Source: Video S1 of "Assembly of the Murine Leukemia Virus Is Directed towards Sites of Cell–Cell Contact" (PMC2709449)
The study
The authors use spinning disc confocal microscopy in 3D over time to follow individual retroviral particles in living virus-producing cells, alone or cocultured with target cells, and ask how cell-cell contact influences virus spread.

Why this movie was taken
It is the first test of the imaging method, with no target cells present. A HEK293 cell was transfected with plasmids for MLV GagPol, Gag-YFP, Env and viral genome (GagPol to Gag-YFP 10:1, which gives infectious labelled virus). Cells showing a few YFP-positive spots were chosen 6 h after transfection. Red is Gag-YFP, the labelled viral structural protein. Single panel; each frame merges a z-stack of 13 images covering 4 µm, taken every 59 s, for about 1 h 12 min in total. A clock is printed at the top; the first frame reads 00:07:52. White marks are author labels for four particles, A-D. The last frame is an overlay of all frames, not a time point, and its clock is unreadable. No scale bar is visible in the first or last frame.

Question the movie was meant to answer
How does the Gag-YFP signal in a virus-producing cell change over time, in brightness and in position?

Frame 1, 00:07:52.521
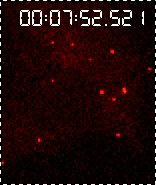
This HEK293 cell has been turned into a virus factory: transfected plasmids supply GagPol, Env and viral genome, plus a minority of Gag-YFP that co-assembles with unlabelled Gag. From other work, MLV Gag is made in the cytosol, carries a myristate that helps anchor it in membrane, and multimerises there by the thousand or more around the RNA genome. The growing shell bends the membrane outward, and the host ESCRT machinery cuts the bud free. Because Gag-YFP goes from dispersed molecules to a dense cluster, an assembling particle should appear as a spot that brightens gradually in place, whereas a finished particle or a Gag-carrying vesicle should arrive already bright and moving. Following brightness and position together tests where Gag assembles, and whether it does so at the surface or on internal membranes.

The cell is early in production. About a dozen discrete Gag-YFP puncta stand out above a faint, uneven haze, probably unassembled cytosolic Gag, which fades toward the likely cell margin. The puncta differ in brightness, so they may hold different amounts of Gag and be at different stages. One frame cannot separate growing buds from completed virions or endosomal Gag, and the merged z-stack hides whether each lies at the surface or inside.

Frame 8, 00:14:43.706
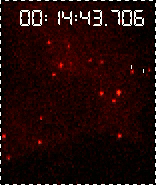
The cell is probably starting a new particle. At the first marked site, where no punctum was distinguishable at 00:08:51, a faint Gag-YFP spot shows by 00:11:47 and is clearly brighter by 00:14:43, with little displacement. Slow brightening in place fits Gag molecules joining a membrane-anchored lattice, fed from the cytosolic pool, better than delivery of a finished particle. Slow drift into the imaged volume remains possible, though neighbouring puncta do not brighten with it. A second mark now stands nearby, but its signal is barely above the haze.

Other puncta behave differently. One bright spot vanishes within about a minute (00:08:51 to 00:09:50), and others appear abruptly at near-full brightness. That is too fast to resemble this assembly, so they are probably mobile Gag-carrying vesicles or virions moving through the volume. Several older puncta hold position without clear growth, perhaps finished particles still attached to the cell. Depth, and so surface versus internal membrane, remains unresolved.

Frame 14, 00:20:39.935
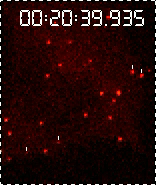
The cell now appears to be building several particles in parallel, each at its own site and on its own schedule. At the second marked site, Gag-YFP was barely above the haze at 00:14:43, forms a distinct punctum by 00:16:43 and is bright by 00:18:42, with almost no displacement. It repeats the behaviour of the first particle, which stays in place with at most modest further gain, possibly because its lattice is nearing completion. Two newly marked sites near the likely cell margin have only faint Gag-YFP, too weak to call.

Two unmarked puncta in the cell body emerge faintly at about 00:17:43 and brighten in place over two to three minutes. They may be assembling too, or rising into the imaged volume.

By contrast, a punctum near the lower margin shifts gradually without clear brightening, as an already formed virion or Gag-carrying vesicle would. The brightening sites moved far less, consistent with anchored Gag, probably at the plasma membrane, though depth is still unresolved.

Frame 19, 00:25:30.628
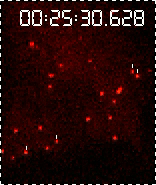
The cell is very probably assembling two more particles, settling the marked sites that were too weak to call. Both, near the cell margin, go from barely above the Gag-YFP haze to distinct puncta within about three to five minutes, shifting little as they brighten. An unmarked site in the cell body does the same, from a trace at 00:21:37 to a clear punctum by 00:24:32. Gradual gain at separate places and times favours local recruitment of Gag over arrival of finished particles. The haze is now slightly brighter than at the start, while established puncta are not, so Gag supply is not being used up and the cell is probably still adding to it.

Once bright, a punctum need not stay put: one of the two earlier marked particles slides toward the other, closing about a third of their separation, mostly by 00:22:36. A membrane-anchored bud could do this by lateral diffusion or membrane movement, so mobility alone does not identify a vesicle. Another bright punctum travels farther in uneven steps, perhaps as vesicular cargo or a surface virion.

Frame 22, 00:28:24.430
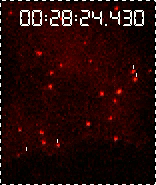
The cell has probably lost one of its newly assembled particles. At the margin, the marked punctum farther out along the edge is still bright at 00:27:26 and absent at 00:28:24, with no fading first. Disassembly of the Gag lattice should dim it gradually, and bleaching should affect its neighbours too, so the whole particle most likely moved away. It may have been cut free and diffused into the medium, or been carried out of the 4 µm volume. Release is plausible at the cell edge, but no departing track is caught between frames a minute apart.

The other three marked particles persist without clear further gain, consistent with Gag recruitment having slowed. The close pair stays resolved as two puncta while one slides past the other, so closeness has not led to fusion. Unmarked puncta shift by different amounts and directions, with one near the upper cell body jumping mainly after 00:27:26, which argues for individual particle motion over whole-cell drift.

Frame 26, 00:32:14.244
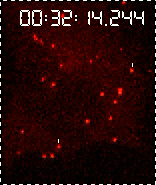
The cell has probably lost a second assembled particle while starting another. One of the close marked pair, among the earliest to brighten, keeps its full Gag-YFP signal at 00:29:23 and is gone at 00:30:20, while its partner stays. This repeats the abrupt loss seen at the margin and again fits departure of an intact particle, by release or by movement out of the imaged volume, better than gradual loss of Gag. It lasted roughly ten minutes or more after becoming bright.

In the upper cell body, a new punctum follows the assembly pattern: absent at 00:28:24, faint at 00:29:23 and bright by 00:31:17, with little displacement. A spot at the lower margin also brightens, but neighbouring puncta shift toward it, so arrival of existing particles could explain that gain.

Nearby, a bright punctum keeps moving and ends as a broken streak, probably because it moved while the z-stack was acquired. Another wanders back and forth, suggesting mobile particles or vesicles rather than anchored assembly.

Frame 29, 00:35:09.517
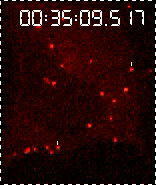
The cell is mainly moving particles it already has; no site shows a convincing new rise in Gag-YFP. Both remaining marked particles stay bright with only small shifts, as expected if their Gag lattices are essentially complete and still held by the cell. A faint punctum in the upper cell body fades into the haze instead of growing, so not every weak Gag-YFP focus becomes a particle, though it may have left the imaged volume.

Traffic is busiest along the lower margin. One punctum just inside it is present at 00:33:12 and gone at 00:34:11, while another appears well beyond the likely cell edge at 00:34:11 and is gone by 00:35:09. That brief visitor is probably a free virion, but its origin cannot be traced. Two puncta then appear abruptly at the margin by 00:35:09, too fast to resemble the gradual assembly seen earlier; they probably arrived already formed.

The streaked punctum in the upper cell becomes compact and moves on, supporting motion during acquisition.

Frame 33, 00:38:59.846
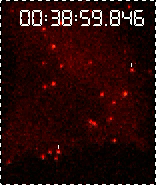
The cell is still reshuffling particles more than building them. Both marked particles keep their Gag-YFP signal. The one at the lower margin moves slightly outward, mostly after 00:37:05, as does the punctum farther along that edge, so the membrane itself may be shifting and carrying attached particles with it.

Turnover at this margin is quick. Two puncta, one of them bright, disappear between 00:35:09 and 00:36:08, and the cluster beside the marked particle regroups repeatedly, with a close pair separating again. These changes fit mobile surface virions or vesicles, not gradual assembly.

One site in the upper cell body may be starting a particle: a trace at 00:37:05 becomes a small punctum by 00:38:03 and stays in place, though still dim. In the lower cell body, a compact punctum becomes elongated at 00:38:59; since a faint neighbour appeared beside it at 00:38:03, two particles may be adjacent, but movement during the z-stack could look the same.

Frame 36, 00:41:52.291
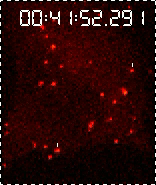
The cell is probably completing one particle and starting others. The dim site in the upper cell body, a trace at 00:37:05, is bright by 00:40:55 and has shifted little, so Gag gain there was sustained for about four minutes. A second faint focus touches it at 00:39:56, so part of the gain could come from a neighbour. Farther up, another site stays barely above the haze from 00:38:59 to 00:40:55, then is a clear punctum in the same place at 00:41:52. It is probably assembling too, although that last step is quick.

At the right of the cell body, inside the lower margin, a trace of Gag-YFP at 00:39:56 is distinct by 00:41:52. That spot drifts as it brightens and a second faint punctum appears beside it, so arrival into the imaged volume is not excluded. The marked particles stay bright without sustained gain, as expected if they are largely complete.

Mobile particles are busy elsewhere. The elongated punctum in the lower cell body contracts, then lengthens along a different axis, favouring neighbouring particles or an irregular vesicle over a brief motion smear. Puncta around the lower marked particle crowd together at 00:39:56 and spread again by 00:41:52, while it barely moves. It is probably still tethered, whereas its neighbours are freer.

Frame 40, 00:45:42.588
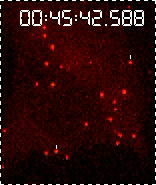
The cell is mostly rearranging existing Gag-YFP. In the lower cell body, the elongated cluster gives off a separate punctum by 00:42:49, becomes one large body again at 00:44:45, then leaves a single compact punctum by 00:45:42. Such splitting and regrouping favours several particles, perhaps carried in or on a mobile compartment, over one growing bud. The missing signal has probably moved away; a punctum appearing abruptly toward the lower right could be part of it, but no track links them.

The marked particle at the upper right holds position until 00:43:47, then makes one clear step by 00:44:45 while its neighbours barely move. Along the lower margin, puncta regroup around the other marked particle, which stays nearly fixed. A spot beyond the cell edge, seen only at 00:43:47, is probably another free virion.

The earlier assembly candidate inside this margin persists and becomes clearer, despite drifting. A second faint focus in the right cell body strengthens by 00:45:42, too recent to call.

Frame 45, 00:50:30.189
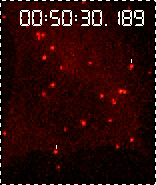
The cell is mostly moving finished particles and losing some from view, with one possible new start. At the lower margin, both neighbours of the marked particle are still present at 00:46:40 and gone by 00:47:37, while the marked one barely moves, supporting the idea that it is tethered. A punctum then appears beyond the cell edge at 00:48:35 and persists there while shifting. It may be one of the lost pair, held on the substrate or a thin process, but no track links them.

The other marked particle steps away by 00:46:40, then drifts back past its starting position, so its hold is looser. A straight streak beside a bright punctum in the right cell body at 00:48:35 suggests a fast, linear run during the z-stack, probably along a cytoskeletal track or surface protrusion; two adjoining puncta occupy that site by 00:50:30. The faint focus nearby that was too recent to call is no longer separate at 00:47:37, so it did not become a lasting particle of its own there.

In the lower cell body, a faint Gag-YFP spot at 00:49:32 is clearer in place a minute later, perhaps early assembly. The dim punctum in the upper cell fluctuates without sustained growth.

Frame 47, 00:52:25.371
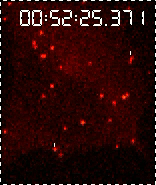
The cell has probably built the particle that was starting in the lower cell body. Its Gag-YFP signal, a trace at 00:49:32, is about as strong as in established puncta by 00:51:28 and holds at 00:52:25, with almost no displacement. The rise takes only two to three minutes, at the fast end of the gradual rises seen here, so movement up into the imaged volume remains possible. The bright punctum beside it does not brighten with it, which argues against a local focus change. The dim punctum in the upper cell stays weak and shows no sustained Gag recruitment.

The punctum beyond the lower margin shifts sideways, then lies close to the marked particle by 00:52:25. If it is one particle, it has returned toward the cell. A freely diffusing virion would probably be lost within seconds, so it is more likely held on a thin process or the outer surface. The marked particle beside it barely moves.

The other marked particle stays put until 00:51:28, then jumps and elongates, probably moving during the z-stack. The pair in the right cell body travels together before changing orientation, suggesting a shared membrane patch or compartment. By contrast, the upper-left cluster separates by 00:51:28, as expected for several particles rather than one bud.

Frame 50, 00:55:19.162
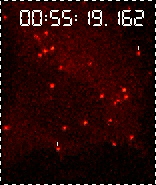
The cell is dispersing clustered particles and losing others from view, with no clear new assembly. The pair in the right cell body turns by 00:53:23, then separates into two compact puncta by 00:55:19. They are therefore distinct particles, and my suggestion that they shared a membrane patch or compartment now looks weaker. In the upper left, an elongated punctum likewise resolves into two from 00:53:23, so its signal was probably two neighbouring particles.

A punctum in the left cell body is still bright at 00:54:21 and gone a minute later, again fitting departure of an intact particle by release or movement out of the volume. The companion of the lower marked particle fades to near the haze by 00:53:23, while the marked one shifts only slightly and stays bright, consistent with tethering.

The other marked particle becomes compact again, supporting motion during the z-stack. It steps toward the likely cell margin by 00:54:21, then pauses. The dim upper-cell punctum still flickers without sustained Gag gain.

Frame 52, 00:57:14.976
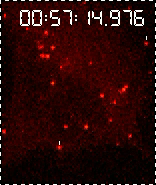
The cell is still moving and regrouping particles it already holds, with no convincing new assembly. The two puncta in the right cell body, which had separated by 00:55:19, are touching by 00:56:16, and a weaker one has joined them by 00:57:14. Separating and meeting again within minutes suggests distinct particles confined to one region, perhaps a membrane area or a cytoskeletal route, rather than fused cargo. A neighbouring faint Gag-YFP spot becomes clearer almost in place, but two frames are too few to call it assembly.

The marked particle at the upper right makes one long outward step by 00:56:16, then pauses with its Gag-YFP signal retained. This stop-and-go motion could be intermittent transport or a particle repeatedly caught on the cell surface. The lower marked particle shifts only slightly, still consistent with tethering.

In the upper left, a weak, elongated punctum moves toward the cluster, mostly by 00:56:16. A punctum at the right of the lower margin shifts and dims by 00:57:14, perhaps leaving the imaged volume.

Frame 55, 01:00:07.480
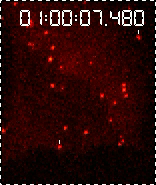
The cell is again redistributing particles it already holds, with no convincing assembly. The marked particle at the upper right makes one large step back by 00:58:12, pauses, then moves off again by 01:00:07. Its reversals fit a particle wandering while loosely held at the surface better than steady directed transport. The lower marked particle hardly moves, still consistent with tethering.

In the right cell body, the weaker third member of the group becomes distinct and all three puncta swing into a line, perhaps along a shared protrusion or cytoskeletal track. In the upper left, a close pair becomes a single compact punctum by 00:58:12. It later brightens, so the two may overlap, but one may have left.

The punctum at the right of the lower margin that I thought might be leaving persists until 00:59:09. By 01:00:07, its brighter neighbour is gone and small puncta cluster around it, suggesting local regrouping. A faint Gag-YFP spot in the left cell body, new at 00:59:09, is still dim: too early to call assembly.

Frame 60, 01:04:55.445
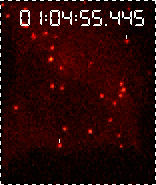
The cell is probably assembling another particle, the first convincing case since the one in the lower cell body near 00:50. In the left cell body, the Gag-YFP spot I called too early strengthens from a trace at 01:00:07 to a distinct punctum by 01:02:03 and is bright by 01:04:55, with little displacement. Its pace resembles the earlier assemblies, while the bright punctum next to it changes little, arguing against a local focus shift. The cell therefore probably still has enough free Gag, and the haze, which is clearly brighter than at the start, agrees.

The marked particle at the upper right hops inward, back outward by 01:02:03, pauses until 01:03:58, then returns near its first inward position. Revisiting nearby positions suggests loose tethering or a confined path. The lower marked particle barely moves.

A punctum at the far left waits, then steps into the cell body by 01:03:58. The right-hand trio bends out of line as its members shift separately, weakening my idea of one shared straight track.

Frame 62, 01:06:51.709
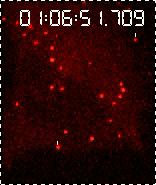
The cell is mainly moving finished particles again, with no convincing new assembly. The recently assembled particle in the left cell body holds its position and its Gag-YFP signal without obvious further gain, so Gag recruitment there has probably slowed, as at earlier sites.

The lower marked particle and two bright puncta just inside that margin all shift outward by differing amounts. Part of this may be membrane movement, but the unequal steps mean the particles also move individually. The marked particle at the upper right makes another long outward hop by 01:05:53, then nearly stops, consistent with loose tethering or a confined path.

At the right of the lower margin, one punctum is gone by 01:05:53 as another appears farther along the edge, only to vanish a minute later. This could be one fast particle or two, then lost by release or by leaving the volume. In the upper left, an elongated punctum steps inward, and two puncta appear abruptly by 01:06:51, too fast for the assembly seen earlier; they probably arrived already formed.

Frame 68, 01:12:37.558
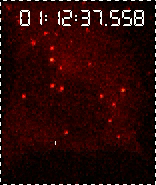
The cell has probably now lost both remaining marked particles, more than 45 minutes after they became bright. The upper-right one dims by 01:08:47, partly recovers as it hops toward the cell body, and is gone by 01:10:42. Dimming with recovery suggests movement in depth, so it may have left the imaged volume, although release is possible. The lower one stays nearly fixed and bright until 01:11:39, then is absent, so its tethering was long-lived but not permanent. Abrupt loss fits detachment of an intact particle better than Gag disassembly.

Some unmarked particles go the same way: one at the lower margin shifts outward, then disappears by 01:08:47, and two of the right-hand group vanish minutes apart, so they left separately. Several cell-body puncta barely move, arguing against a general focus shift. Among them are particles that brightened during the movie, such as those that rose near 00:50 and 01:02, so assembly is not always followed by departure within this time.

No convincing assembly appears, yet the Gag-YFP haze is about half again as bright as at the start, while long-lived puncta hold steady or dim slightly. Free Gag has therefore probably accumulated. Across the movie, Gag brightens gradually at nearly fixed sites; motion and sudden loss, where they occur, come later.

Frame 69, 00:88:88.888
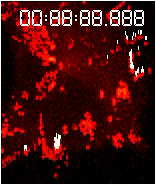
The cell keeps most of its Gag-YFP particles in separate territories, as this overlay of all time points shows; it is not a later event and carries no order or dwell time. Visited positions merge into patches in the upper-left, right and lower cell body and along the lower margin, while much of the central cell stays empty. That empty region overlaps an oval where the haze is weakest, probably the nucleus, so particles may avoid it because of the nucleus or because the membrane over it lies outside the imaged depth. Elsewhere, membrane, protrusions or the cytoskeleton probably restrain them. The narrow, straight trail toward the lower margin belongs mainly to one punctum that appeared near 00:14 and drifted for about 15 minutes. A slow drift of this kind fits a particle carried by membrane better than fast motor transport.

The lower marked particle's labels form a tight cluster, supporting long-lived tethering. Those at the upper right spread widely, so "loosely tethered" now looks too restrictive for that surviving particle; it probably roamed along the surface or a track. Few positions lie beyond the lower edge, as expected if released virions diffuse away between frames.

Together with the time series, this supports gradual Gag recruitment at nearly fixed sites, then variable mobility and, for some particles, abrupt loss. Assembly at the plasma membrane is likely, but the merged depth cannot prove it.

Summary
The transfected HEK293 cell makes MLV Gag, which from other work multimerises on membrane around the RNA genome and buds with ESCRT help (PMC4848597). At 00:07:52 it holds about a dozen bright Gag-YFP puncta above a haze that is probably unassembled Gag. The cell then appears to build four marked particles: Gag-YFP rises from near the haze to bright within about four to seven minutes at almost fixed sites, first around 00:15, next by 00:18:42, then two near the margin by 00:25:30. Gain then slows, probably as each lattice nears completion. Unmarked sites do the same, including later ones near 00:40, 00:50 and 01:02. Bright puncta roughly double to just over 20 by about 00:20, then stay at 20 to 27. Two marked particles vanish abruptly, by 00:28:24 and 00:30:20. The other two persist for over 45 minutes, one roaming in hops and the other nearly still, and disappear by 01:10:42 and 01:12:37. Several unmarked particles that assembled during the movie remain to the end. Meanwhile the haze brightens by about half, although long-lived puncta do not, so free Gag probably accumulates.

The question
The movie answers clearly that single Gag-YFP sites brighten gradually, over minutes and nearly in place, before they become mobile, stay put or are lost suddenly. The best evidence runs from 00:08:51 to 00:15:43, 00:14:43 to 00:18:42 and 00:18:42 to 00:25:30. Losses are at 00:28:24, 00:30:20, 01:10:42 and 01:12:37, and the overlay shows one marked particle confined and another spread widely. This favours local Gag recruitment over arrival of finished particles, and the pace is of the same order as HIV-1 Gag, which reaches 90% in 8 to 9 minutes (PMC2766258). The movie answers only partly where and how: merged depth hides surface versus internal membrane, one-minute sampling misses departures, so release is inferred, and the brightest puncta reach the top of the display, which could hide some late gain. One cell cannot give general rates.

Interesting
First, completed particles stay for very different times: the marked ones were lost about 4, 12, 48 and 56 minutes after becoming bright, and others never left. HIV-1 release was seen about 25 minutes after assembly began (PMC2766258). Scission or surface retention may vary between sites. I am confident of the spread, unsure of the cause. Imaging ESCRT recruitment (VPS4) and a pH-sensitive Gag tag, or blocking VPS4, could separate delayed scission from tethering after it.

Second, particles roam in separate territories and leave much of the central cell empty in the overlay. The empty part overlaps a dim oval that is probably the nucleus, so imaging depth may explain it; actin, protrusions or membrane domains may confine particles elsewhere. I am moderately sure of the pattern, not of the cause. A membrane marker, deeper stacks, faster tracking and actin or microtubule drugs would test it.

Third, convincing assemblies become less frequent after about 00:32, roughly eight before and four or five after, although the haze keeps rising. Something other than bulk Gag, such as genome RNA or competent membrane, might limit initiation. My confidence is low, since crowding and the brighter haze could hide new sites. Automated counting across many cells, with labelled genome and bleaching controls, would test it.

